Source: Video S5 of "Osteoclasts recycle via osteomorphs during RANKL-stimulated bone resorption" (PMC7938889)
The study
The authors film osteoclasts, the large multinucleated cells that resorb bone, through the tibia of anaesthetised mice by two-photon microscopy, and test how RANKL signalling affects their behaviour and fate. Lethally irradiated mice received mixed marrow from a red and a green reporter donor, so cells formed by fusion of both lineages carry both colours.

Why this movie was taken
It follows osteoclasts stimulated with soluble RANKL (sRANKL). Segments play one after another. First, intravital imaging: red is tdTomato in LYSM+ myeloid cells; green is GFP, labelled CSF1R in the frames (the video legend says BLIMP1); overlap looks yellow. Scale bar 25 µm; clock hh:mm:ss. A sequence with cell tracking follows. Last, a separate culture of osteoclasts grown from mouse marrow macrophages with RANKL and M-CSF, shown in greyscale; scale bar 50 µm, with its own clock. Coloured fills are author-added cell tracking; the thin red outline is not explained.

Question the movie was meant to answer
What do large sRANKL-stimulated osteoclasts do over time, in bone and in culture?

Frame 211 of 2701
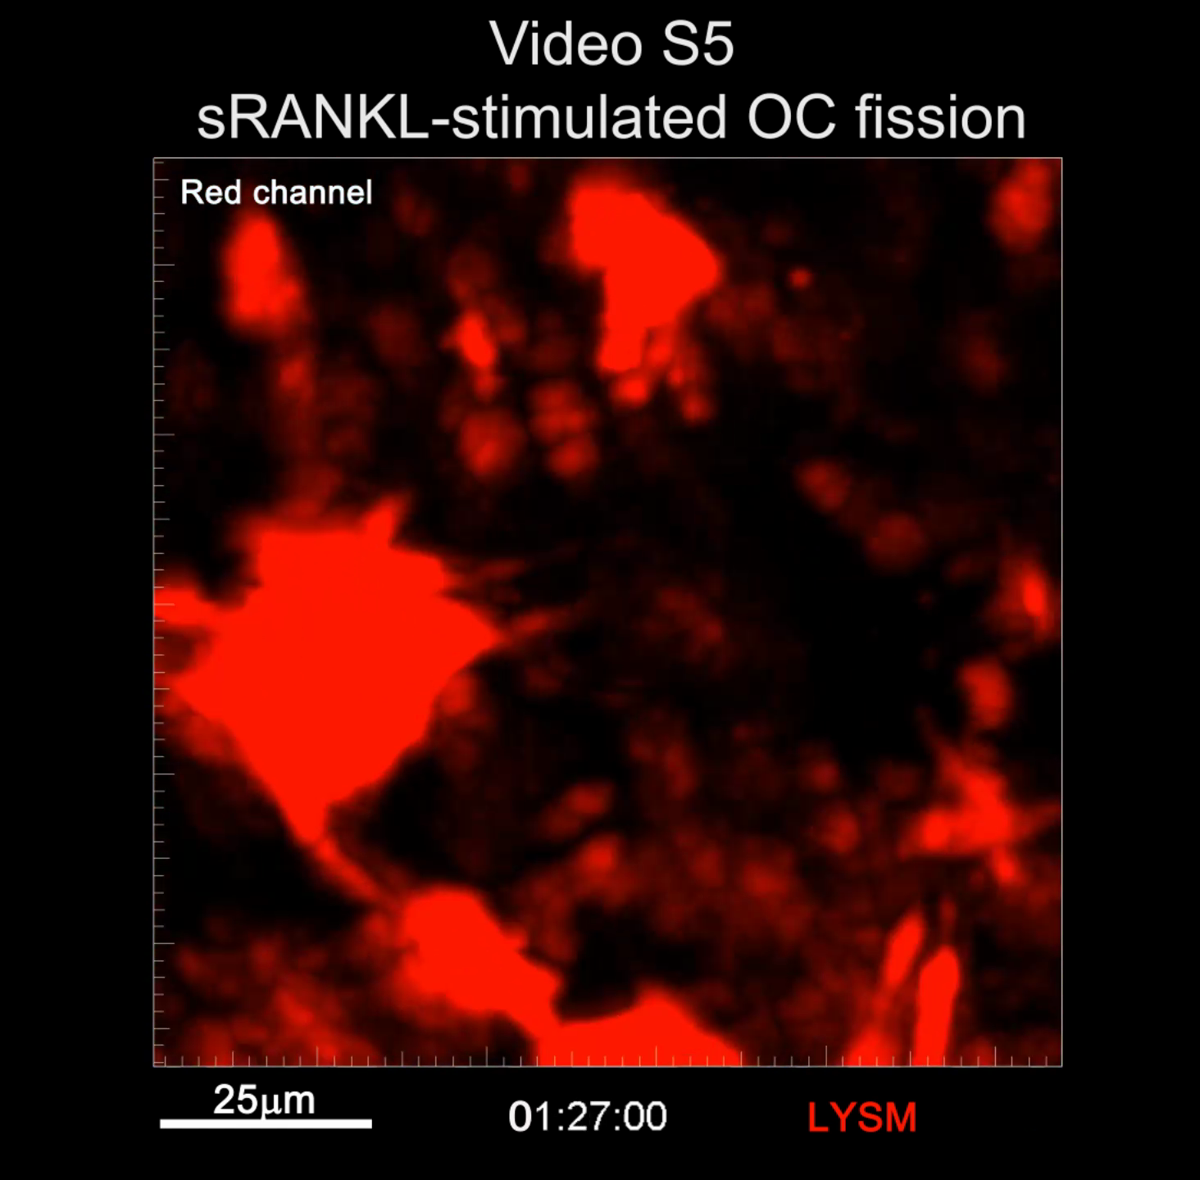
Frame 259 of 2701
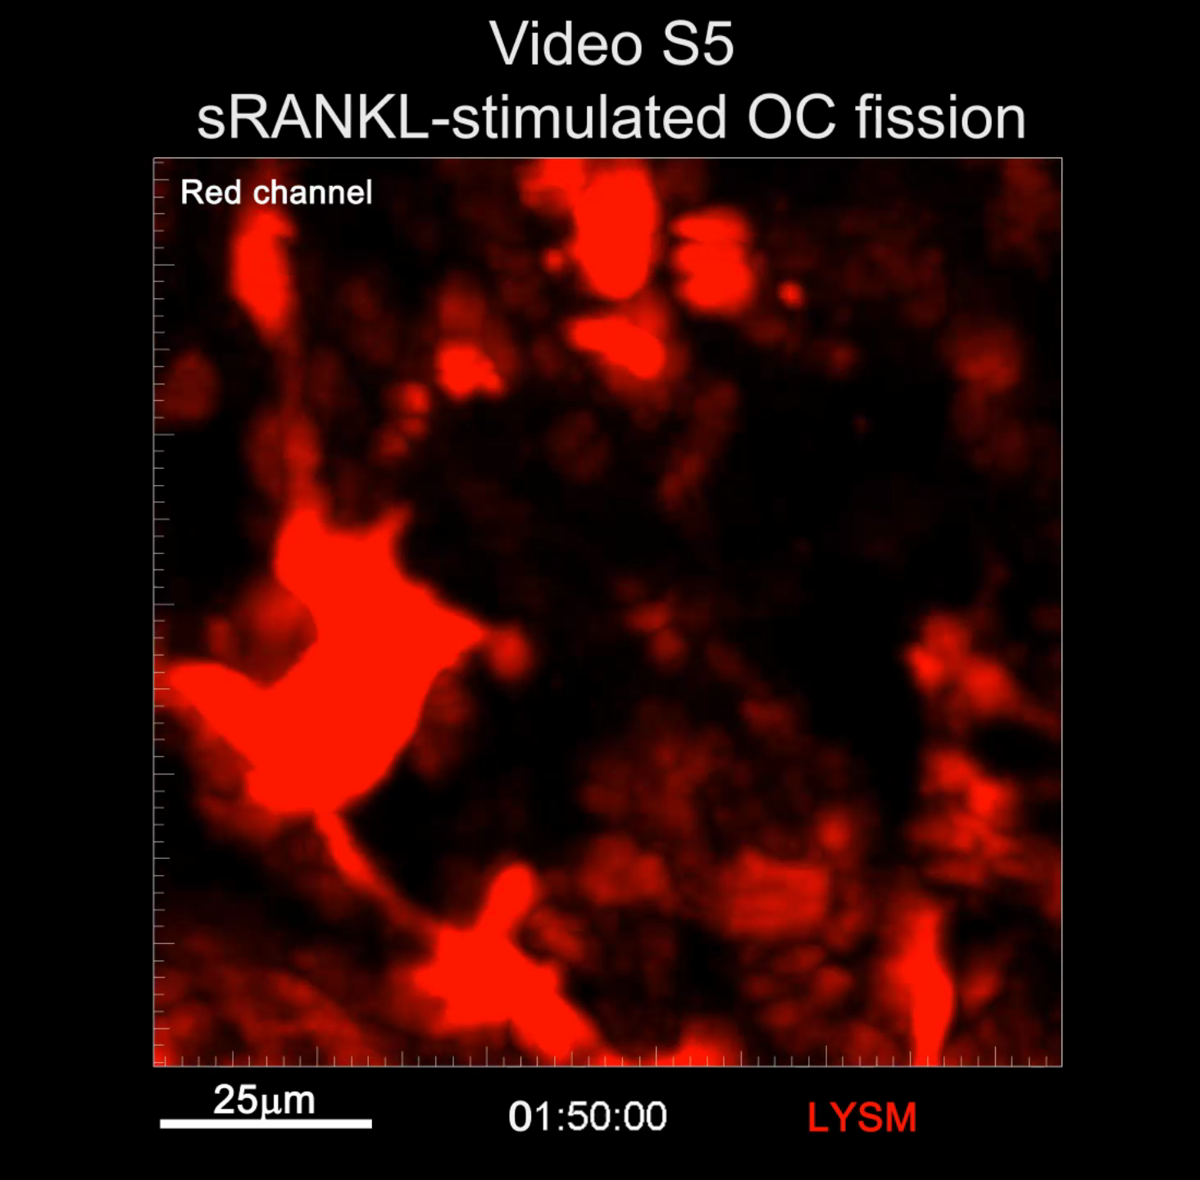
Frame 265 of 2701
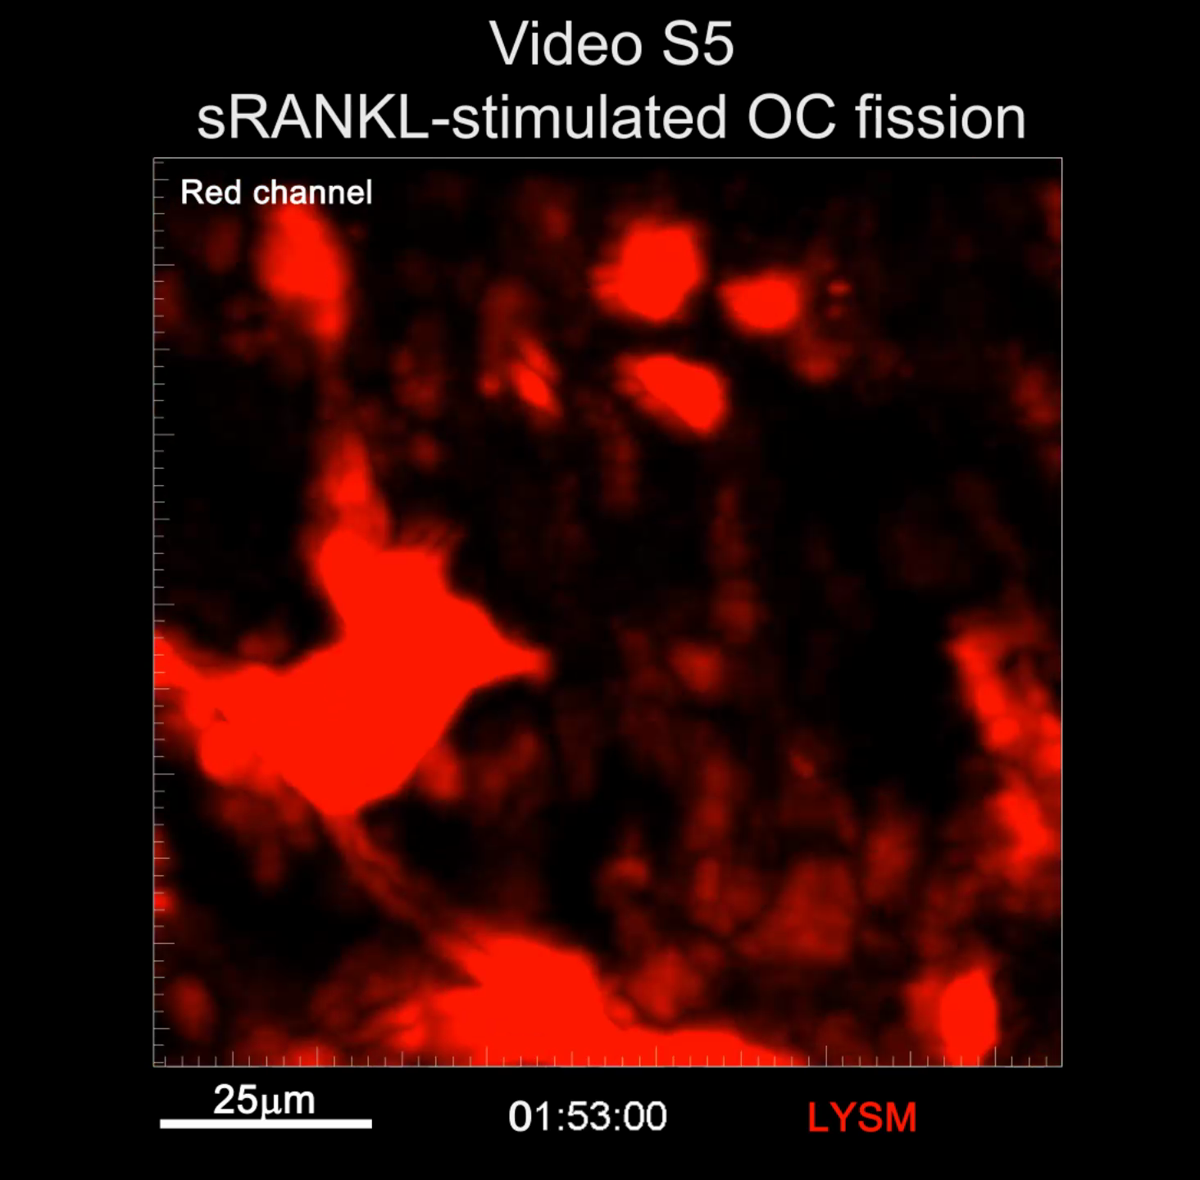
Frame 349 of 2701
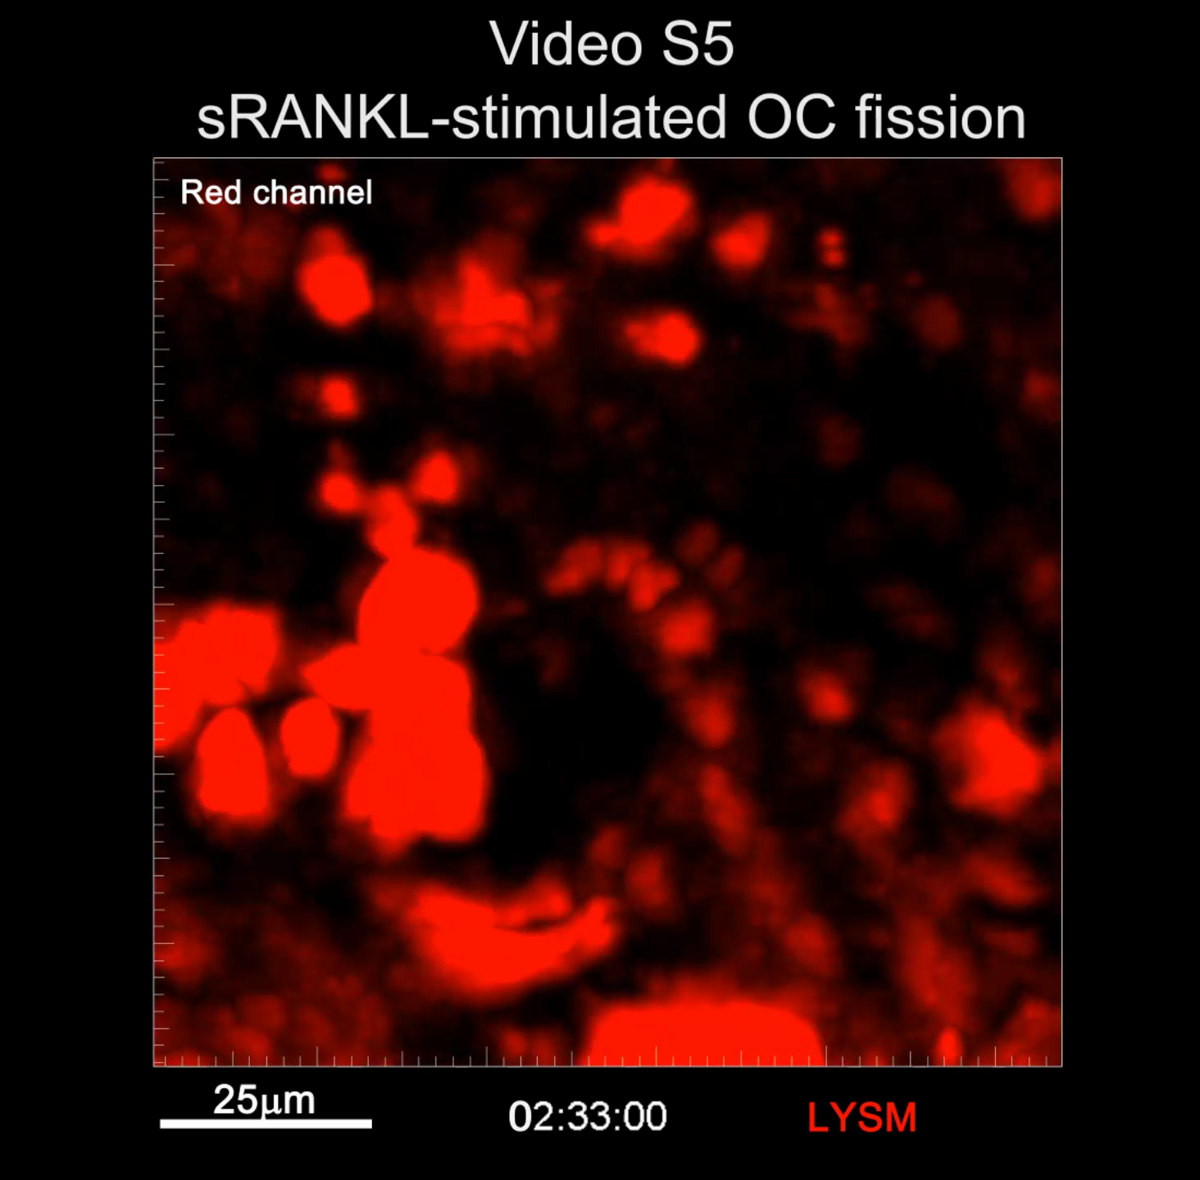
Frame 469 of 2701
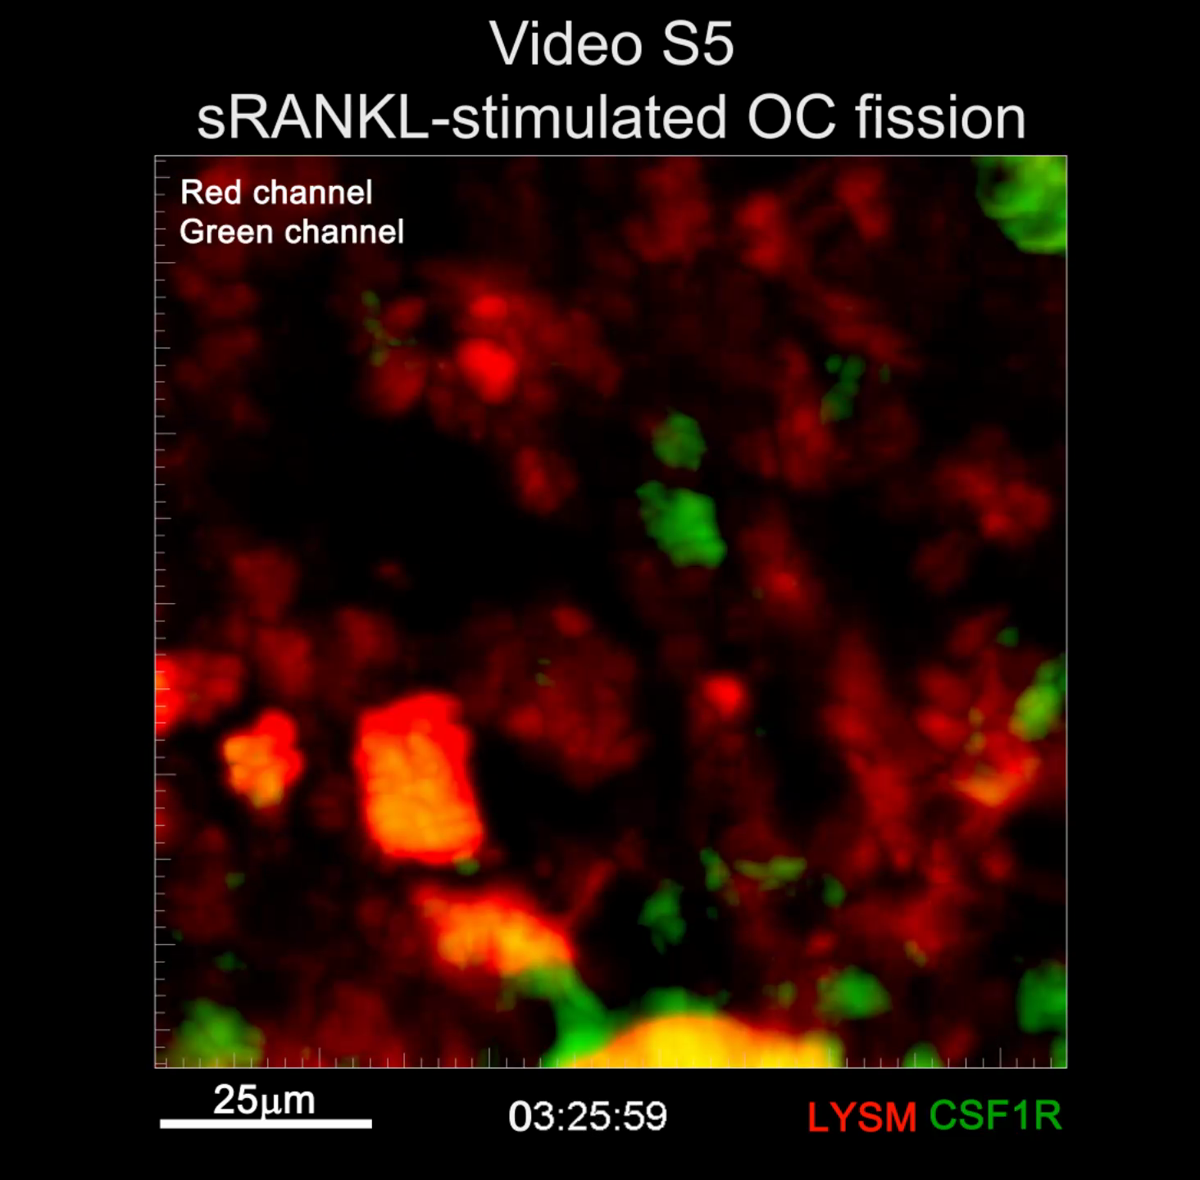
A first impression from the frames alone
A spread giant osteoclast becomes a stack of smooth rounded lobes within about half an hour, after more than two hours of slow bridge thinning. Frames: the cell is one spiky spread body at 2:09, a column of rounded lobes with flank bodies at 2:33, and separate smooth bodies at 2:46. The earlier bridge to the lower lobe took about 1.5 h to thin and disappear. Two tempos and two geometries suggest two processes. Inference: traction between separately adhering territories draws out the bridge. A sudden loss of adhesion then lets cortical tension round and pinch the body. An abrupt switch from spread to rounded is not expected from fission by crawling alone, so it may mark a decision to detach from bone. Apoptotic or laser-induced rounding is the main rival. The main piece stays bright and compact until 3:26, which weakens that rival.

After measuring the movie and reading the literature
Two large bone cells lobe, then split
In one movie from a RANKL-treated mouse, two large cells each became lobed and split into smooth pieces within about half an hour, but a laser-killed cell in another movie goes through similar shapes, so shape alone cannot tell controlled splitting from damage.

The main limits come first. Detachment, tension and cell death were not imaged, and these files cannot test them. The one discriminating shape test I could make went against the proposal: a laser-killed cell passes through the same shape order.

Osteoclasts stimulated with RANKL can split into smaller cells. The first reader proposed two processes here: a slow drawn-out bridge, then an abrupt loss of adhesion that rounds and pinches the body.

What is seen: 2 of 2 cells measured in this field become lobed and then resolve into smooth separate bodies within about 25-35 minutes. The main cell does so from 2:16 to 2:42, the untracked upper cell about 50 minutes earlier. By eye, clefts appear before the final rounding. The numbers support this only partly: solidity falls from 0.73 to 0.61 and later reaches 0.97, but the minimum includes a flank body, and the highest threshold shows an early rise. Lobing starts at one registration step and the sudden smoothness at 2:33 falls on another of about 3 µm. The bridge fluctuates rather than thinning steadily, and disappears beside a further step. 'Abrupt switch' is too strong, and two processes are not shown; there is one bridge.

Is it fission or death? The ablated cell in Video S6 retracts slowly, clefts and breaks near 2:20-2:40. Afterwards the two diverge, one cell each: area in the killed cell's box falls 79% in about 43 minutes; the S5 territory falls 35%. The S5 main body is still double-labelled at 3:26, which favours a live product. Against this, it shrinks slightly at the end, the upper cell's pieces nearly vanish, and red area falls across the field. No full sequence was found in the sampled S4, S7 or S8; steady-state movies were not opened.

The paper uses this very cell. Figure 3A-C plots one early fission and three clustered at about 2:05-2:35, so the two tempos are in print, though not discussed in what I read. Figure 3C gives 12,177 falling to 3,072 µm³, unlike the text's preserved volume. Jansen and colleagues had reported breaking bridges, multi-way splitting and rounded, partly detached products in culture. What is left is a description of a lobed intermediate, a second untracked cell, and a caution that shape does not separate fission from killing.

My judgement: probably the paper's fission (about 50%), with damage a serious rival (about 35%).

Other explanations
Damage or early death (phototoxicity, anaesthesia, poor perfusion), about 35%. For: the ablated cell in S6 retracts for about 1.5-2 h, clefts and breaks at about 2:20-2:40 with the same solidity order, and some first pieces are about 10 µm wide (50 px at 0.198 µm/px; neighbouring macrophages may be included). Cells in the S5 field retract and break in turn; small beads form; upper pieces shrink. Against: a bright double-labelled main body lasts at least 44 min after separation; the paper reports no spontaneous apoptosis in >130 h. Without a death marker this does not exclude slow death.
Projection, saturation or refocus as the whole effect, about 10%: fits frame 351, possibly the onset at 316 and the loss of the bridge at 271; does not fit rounding in the continuous run 356-371 or the upper cell.
Already separate cells piled together, about 15%: saturation hides boundaries, and at threshold 245 more than one body is present from 2:09. Not excluded for the flank bodies.
Two processes (traction for the bridge, tension for the lobes): untested; n = 1 bridge. One contracting cell with one narrow neck and several lobes would look the same. Rivals overlap, so figures do not sum to 100.

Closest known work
PMC7938889 (opened; source): same cell, same fissions and timing. Left as new: description of the lobed stage, the second, untracked cell, and the shape likeness to the ablated cell.
PMC3349023, Jansen 2012 (opened, passages; nearest independent): cultured osteoclasts form compartments joined by tubes that thin and break, two or three at once or in turn; some products became 'more round', 'partially detached', later reattached and fused; some compartments held apoptotic nuclei. Same: bridges, multi-way splitting, rounding, partial detachment. Differs: culture; rounding is described after fission.
PMC3397214 (opened): fission within a few hours or less, citing 1-2 h by Pavlos and Ng.
PMC10703810 (opened, passages): counts fission and apoptosis on bone paper; no lobed stage in the passages read.
PMC13736475 (opened, passages): review leaving the role of fission open, including clearance of ageing nuclei.
PMC9718877 (opened, passages): review repeating the source result.

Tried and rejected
Cleft-before-round as a sign of controlled fission: rejected, since the ablated cell shows it too. Same order at every threshold: withdrawn; threshold 245 shows an early rise, and the flank body affects the minimum. Bleaching as sole cause of shrinkage: background median stayed about 25-40 over frames 301-461 while upper pieces shrank, but focus steps near 416 and 426 contribute. Steady bridge thinning: not supported; widths were too noisy and merged with neighbours, so only peak and connectivity were kept. Comparing field-wide decline in S5 and S6: both fall, but views and focus differ, so phototoxicity is neither shown nor excluded. The S6 box sum can include macrophages, and the S5 territory loses the left-edge body, so -79% against -35% is a rough contrast of one cell each.

